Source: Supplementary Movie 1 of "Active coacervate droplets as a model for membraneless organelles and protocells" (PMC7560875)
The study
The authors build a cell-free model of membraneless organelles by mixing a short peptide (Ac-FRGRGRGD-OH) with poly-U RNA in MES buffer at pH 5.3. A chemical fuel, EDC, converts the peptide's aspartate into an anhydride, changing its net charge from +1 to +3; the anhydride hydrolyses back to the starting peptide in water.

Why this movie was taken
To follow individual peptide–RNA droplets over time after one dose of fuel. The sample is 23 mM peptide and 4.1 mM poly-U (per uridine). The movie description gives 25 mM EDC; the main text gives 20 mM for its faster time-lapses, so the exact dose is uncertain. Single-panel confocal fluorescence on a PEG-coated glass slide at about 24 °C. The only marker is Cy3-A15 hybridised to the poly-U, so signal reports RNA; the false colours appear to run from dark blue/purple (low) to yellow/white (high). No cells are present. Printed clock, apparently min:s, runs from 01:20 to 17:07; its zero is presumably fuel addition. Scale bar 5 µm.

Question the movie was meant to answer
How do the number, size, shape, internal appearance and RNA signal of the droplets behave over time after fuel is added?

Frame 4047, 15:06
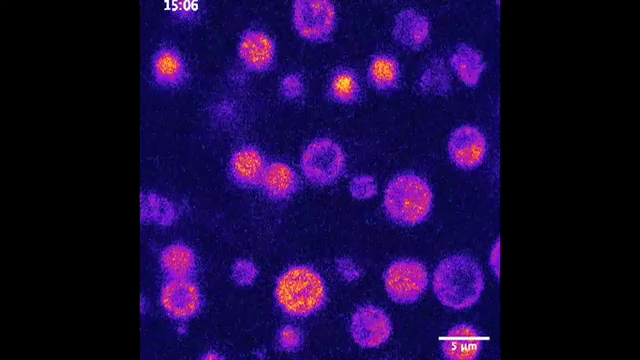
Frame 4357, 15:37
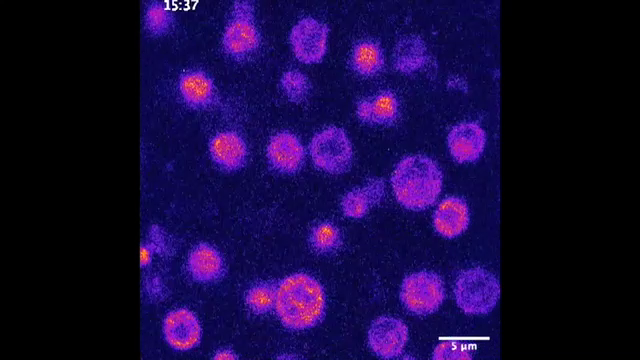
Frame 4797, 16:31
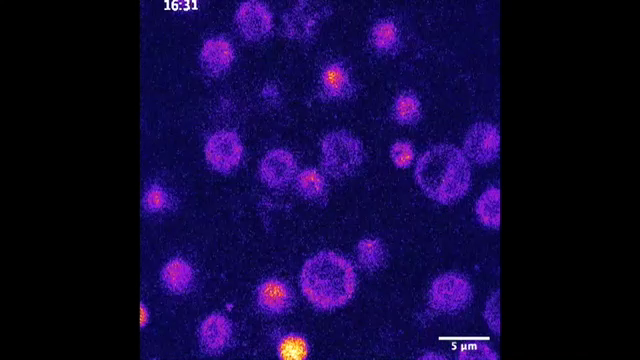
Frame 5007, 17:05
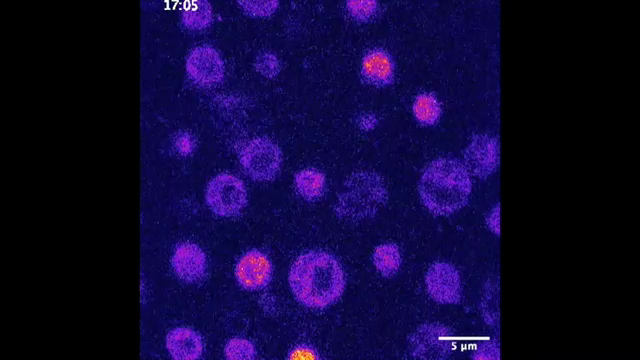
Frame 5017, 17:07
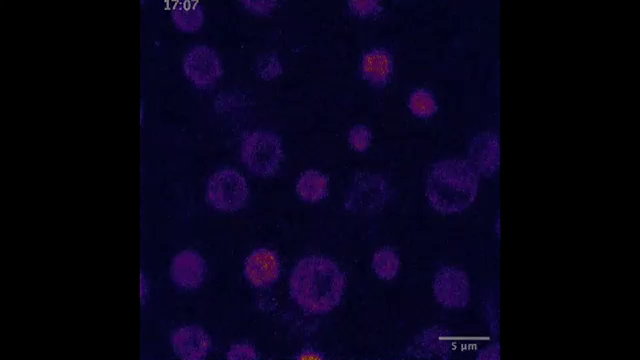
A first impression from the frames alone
Failing droplets remain as ragged patches for tens of seconds instead of dispersing. Seen: the ring loses its outline by about 16:40, yet at 17:05-17:07 a ragged patch of RNA signal about 5 µm across still lies there. The upper-right droplet likewise stays as localised patches for many seconds. Established: free polymer would diffuse out of a region this size within seconds at most, and independent micrometre-sized fragments should wander apart in watery medium over this time. Inference: the remnant may still be connected, as a swollen, weakly bridged network. Alternatively, it may be a liquid near its dissolution threshold, where very low surface tension permits a ragged outline. Either differs from simple shrinkage or immediate release of RNA.

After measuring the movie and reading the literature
Collapsing RNA droplets break into lingering ragged clumps
When the fuel runs out, some peptide–RNA droplets lose their round shape and hang on as ragged patches for tens of seconds before fading, which the authors already describe and show.

What cannot be settled comes first: no test available here tells whether the remnants are one connected network, a very low-tension liquid, or separate pieces that move slowly.

As fuel runs out, these droplets hollow, lose their round outline and fall into ragged patches. Lingering is real, but in 2 of the 3 droplets the first reader named, not in the headline one. The ring right of centre still has a clean outline at 16:40. Its signal drops at about 16:51-16:53 and then rises again, from 135-160 to 223-246, with the ring round once more. That is most likely a focus excursion. It becomes ragged only at 17:00-17:02, seconds before the movie ends, so it says nothing about tens of seconds.

The other two do. The upper-right droplet keeps a spread of 1.2-1.4 µm for about 15 s while its signal halves, and is a faint, wider patch at 24 s. The top-edge droplet falls to a third of its signal over about 24 s while widening from 1.35 to 1.96 µm. Frozen annotation frames are excluded.

Movie 2 is the same recording. In Movie 3 the single droplet fades over about 110 s, shedding pieces. In Movie 4 fragmentation is general. Of 9 large objects followed for 48 s, 4 were still near their place, 2 were gone, and 3 could not be identified with confidence.

Are the patches still connected? One Movie 4 clump stays a connected 13-16 µm2 patch for 36 s, more than freely diffusing pieces at 0.2 µm2/s would allow. Against this, its radius of gyration overlaps that of random windows, slow late objects move at only 0.02-0.09 µm2/s, and at 0.05 over half of separate pieces would still be there after 30 s. So cohesion is suggested in one clump and not shown in general. Immediate release of all RNA is excluded in the droplets counted. The cause, loss of the charged peptide, is inferred.

The source paper reports all of the visible part: loss of roundness, protrusions and fragments surviving tens of seconds, with ragged patches in place at 22 and 32 s in Fig. 4d and a ragged droplet at 58 s in Fig. 4e. In review the authors called the persistence surprising. A later paper attributes it to solid speckles of long poly-U. Only rough spread measurements are left as new, so the score is low.

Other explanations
(1) Swollen, weakly bridged RNA network, about 0.35. For: branched, string-like clumps; a later paper of the group speaks of solid speckles of long poly-U. Against: FRAP of single-phase poly-U droplets in a related system shows a fairly liquid phase, though not at collapse. (2) Near-threshold liquid of very low surface tension, about 0.45. For: protrusions pinch off and shapes change within seconds. Against: branched pieces do not round up in view. (1) and (2) cannot be separated here. (3) Separate fragments that merely diffuse or settle slowly, some stuck to glass, about 0.2: raised, because slow late objects (D 0.02-0.03) and the non-discriminating Rg test allow it. Against: the large Movie 4 clump itself drifts by microns. (4) Focus/cap artefact: probably explains the headline ring's apparent early failure, not the other droplets. (5) Frozen frames or noise: excluded for the persistence by dropping the freezes.

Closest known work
Nearest: PMC7560875 (source, opened): the same phenomenon in Fig. 4d,e and Movies 3-4. PMC13485242 (opened in passages): same group; earlier droplets broke into tens of fragments living a few tens of seconds, survival attributed to solid speckles of long poly-U; a new peptide gives minutes. PMC9828839 (opened in passages): poly-U shell swells, detaches and fragments, surviving several seconds; differs by a second polyanion. PMC9400878 (opened in passages): same peptide in microfluidics, vacuoles then division. PMC10582082 (opened in passages): different active coacervate whose shells collapse back to droplets. PMC13031873 (opened in passages): DNA changes dissolution and morphology. Wenisch et al., Chem (cited): not opened. Left as new: only rough numbers for patch spread and signal.

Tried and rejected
Radius of gyration as proof of cohesion in Movie 4: rejected after a random-window control gave overlapping values. Laplacian spot detection picked up speckle inside intact droplets; its step sizes were discarded for thresholded objects, whose tracks are short, so D is rough. First ring tracking locked on to the neighbouring ring before frame 595 and used a wrong pixel size; those rows were discarded. A check crashed and was redone as a check. Absolute RNA amounts not attempted: false colour, summed channels are not linear. Contour fluctuations not attempted at 0.4-0.6 s per frame with this noise.

